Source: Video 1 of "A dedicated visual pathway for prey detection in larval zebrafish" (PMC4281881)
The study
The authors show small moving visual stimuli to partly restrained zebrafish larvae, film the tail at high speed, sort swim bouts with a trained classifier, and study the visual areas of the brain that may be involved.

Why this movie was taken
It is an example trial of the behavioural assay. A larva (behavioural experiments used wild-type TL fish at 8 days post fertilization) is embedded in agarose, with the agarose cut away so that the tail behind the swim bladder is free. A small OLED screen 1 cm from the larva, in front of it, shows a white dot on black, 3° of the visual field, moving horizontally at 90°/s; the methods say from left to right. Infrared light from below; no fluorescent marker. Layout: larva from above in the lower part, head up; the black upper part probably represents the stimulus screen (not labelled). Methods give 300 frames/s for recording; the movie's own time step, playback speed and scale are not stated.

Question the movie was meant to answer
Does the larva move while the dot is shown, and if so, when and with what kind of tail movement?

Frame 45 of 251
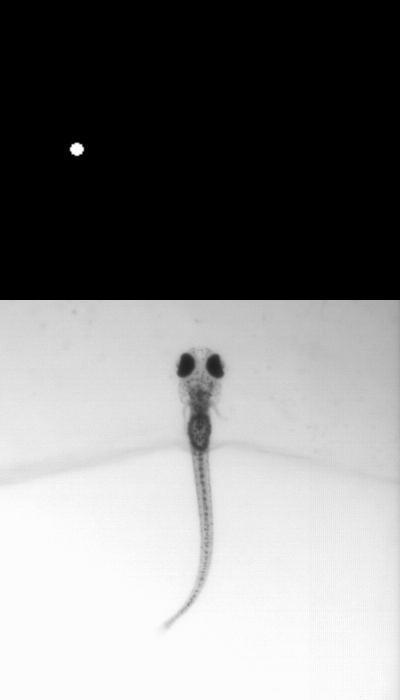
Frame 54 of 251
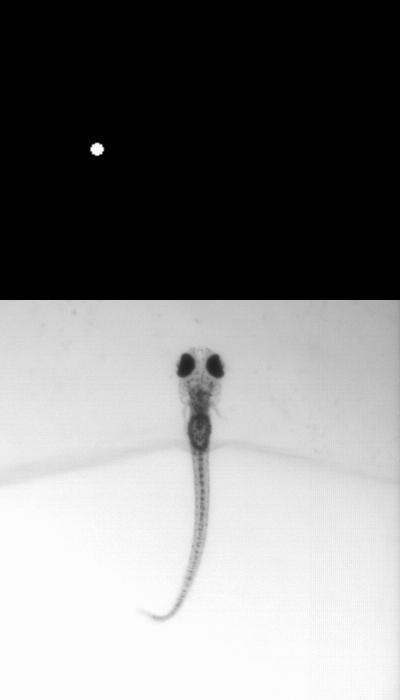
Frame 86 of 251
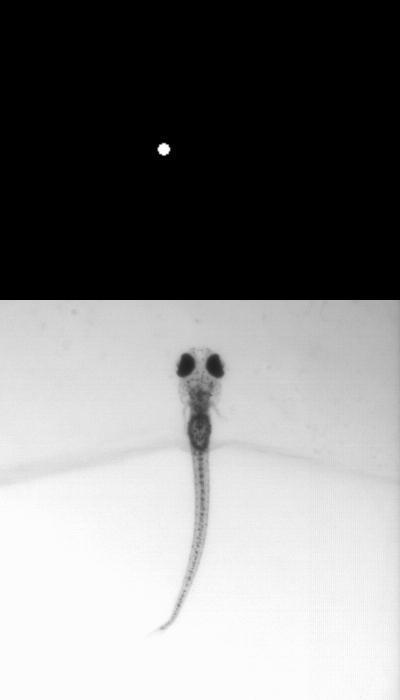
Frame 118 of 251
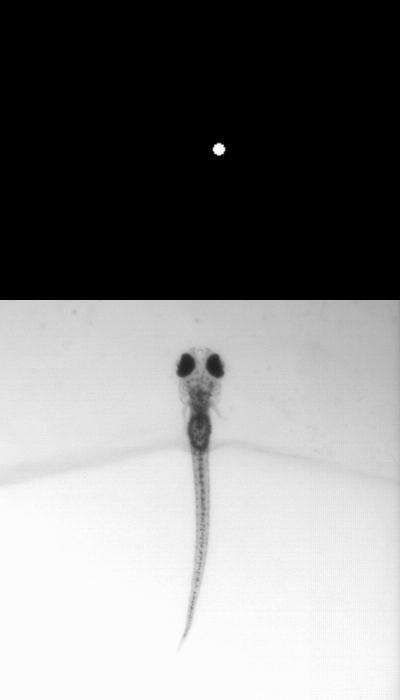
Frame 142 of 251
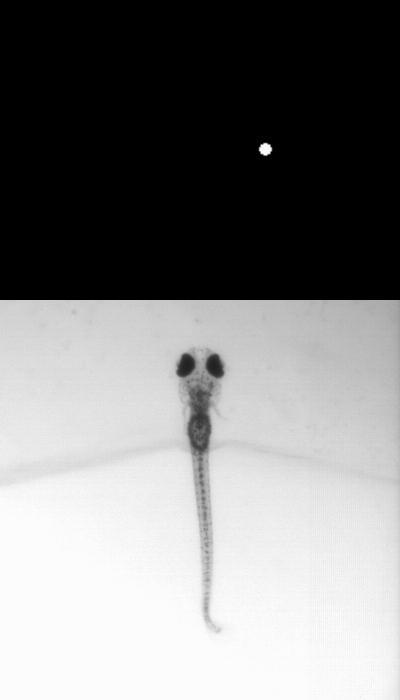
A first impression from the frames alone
The tail's overall bias looks like a delayed copy of the dot's azimuth. Seen: leftward bias is large when the dot is far left (51-65), shrinks as it nears the midline (86-122), reverses, and grows rightward as the dot moves out (155-229). Two landmarks give nearly the same lag: crossing at about frame 106 to reversal at about 124, and dot exit after about 211 to deepest bend at about 229. Each is about 18 frames, or 60 ms at 300 frames/s. Inference: steering may be graded and updated during swimming, with the roughly 30 Hz beat added on top, and not only chosen once per bout. Peak timing is uncertain by about one 33 ms beat, and one sweep cannot separate tracking from a stereotyped two-bout sequence.

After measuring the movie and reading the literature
Larval tail bend shifts with the passing dot
In one filmed trial, as a prey-like dot sweeps from left to right a fish larva bends its tail left, lets it relax, then bends it steadily further right over about a third of a second, but one sweep cannot show that the dot drives this growth.

The decisive test could not be run. To show that the dot steers the tail moment by moment, one must change its speed, stop it or reverse it; here there is one larva and one sweep. The paper's only other movie is brain imaging.

The sequence itself is real. The dot moves linearly at 90 deg/s if one frame is about 1/300 s. I traced the tail in every frame and averaged out the 30 Hz beat. The rear tail bends 56 deg left at frame 63, relaxes to 14 deg left by 120, passes zero at 126 and reaches 97 deg right at 230. In the second bout the rightward bias rises in 9 of 10 beat-to-beat steps to frame 232, and in 7 of 8 while the dot is visible.

A "delayed copy" is too strong. Beating almost stops at 80-86 and at 116, and the side changes as it restarts near 120. So this looks like two movements: a left J-turn that relaxes, and a new bout to the right after the dot has crossed. Delay and gain differ between phases and along the tail (rear 22 then 16 frames; middle 34 then 30). The front third never goes clearly left, and the bias stalls around 200-215. A curve that ignores the dot fits frames 64-205 better than a delayed copy, though with more free parameters, and over 64-230 the rear tail gives a tie. The high correlation means little, since any two ramps correlate.

The paper's plotted dot trials do not repeat it: in 0 of 2 traces in Figure 1C does the bend swing from left to right. One J-turn deepens leftward for about 360 ms; one 650 ms forward swim shows no swing. Stimulus timing is not drawn, so this counts against a rule, not against this trial. Figure 6C shows other one-sided bends that return slowly to rest, as the left phase here does.

The paper says J-turns go toward a dot at the side; it does not plot bend against azimuth. Trivedi and Bollmann described a graded slow bend under a 30 Hz beat, set by target angle. Jouary and colleagues, the nearest work, argued from delayed feedback that bouts are adjusted in real time. What is left is one example of bias growing within a bout over about 340 ms. Its cause is untested: I give 0.55 to two target-directed bouts, 0.25 to continuous tracking and 0.18 to a fixed sequence.

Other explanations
1. Continuous online tracking with fixed delay, 0.25. For: r = 0.99 with the dot; 9 of 10 beat steps rise; tracking continues to about exit. Against: any two ramps correlate this well (r = 0.99 at lag 0 and at 18); lag and gain differ between phases and segments; stall at 200-215; near-pause in beating. Figure 1C, 0 of 2 traces: a J-turn deepens leftward (about 105 to 60 px) from about 100 to 460 ms, in which a 90 deg/s dot moves about 32 deg right; a forward swim of about 650 ms shows no left-to-right bias (read by eye). Those traces carry no stimulus timing, so they speak against a general rule, not against this trial.

2. Stereotyped left-then-right sequence not set by the dot's current place, 0.18. For: one sweep, one speed, no control; the dot-free curve fits as well or better. Against: both bends match the dot's side, a coincidence otherwise (n = 1).

3. Tracking or display artefact, 0.02. Against: noise 0.05 deg, overlays correct, time base agrees with 90 deg/s. The dot panel may have been added later; an offset would shift the lag only (inference).

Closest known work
NEAREST: PMC5034285 (Jouary 2016; opened). Head-fixed larvae, virtual prey: delaying feedback to bout end lengthens bouts (215 vs 191 ms) and halves capture success; the authors conclude bouts are modulated in real time. Same: the mechanism the first reader infers. Differs: closed loop; no beat-by-beat bias against azimuth in the passages read. LEFT AS NEW: only one open-loop example of bias growing beat by beat beside a moving dot, cause untested.

PMC3650304 (Trivedi & Bollmann 2013; opened): graded slow asymmetric bend on a 28-30 Hz symmetric beat, scaling with target angle before the swim. Same: slow bias plus beat. Differs: set per bout; they suggest vision is less effective during a bout.

PMC4386024 (Bianco & Engert 2015; opened): tethered larvae make several unilateral bends toward a moving spot.

PMC6930116 (Bolton 2019, eLife 51975; opened): bout direction scales with prey azimuth and velocity before the bout; free swimming.

PMC3675323 (Westphal & O'Malley 2013; opened): larvae separate manoeuvres by pauses; juveniles fuse them.

PMC12002292 (Zhao 2025; opened): prey-dot hunting; no bias tracking in the passages returned.

PMC4074224 (Patterson 2013) and PMC3240898 (Bianco 2011) could not be opened.

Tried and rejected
Correlation against lag: uninformative, two ramps give r = 0.99 at lag 0 and 18. Through-origin fits split by phase used instead. Dot-free two-phase curve against delayed copy: better over 64-205, near tie over 64-230 for rear and whole tail, more parameters. Passive decay as the whole left phase: not settled. Splices or repeats: none. Eyes: right eye turns nasally about 6 deg at 37-61 and stays; left eye turns nasally in stages, -2.5 deg by 109, -6.8 by 205 (rest noise 0.13-0.21); fits both a second hunting event and tracking. Corrected from my first draft: growth in the second bout lasts about 340-360 ms, not 120 ms.

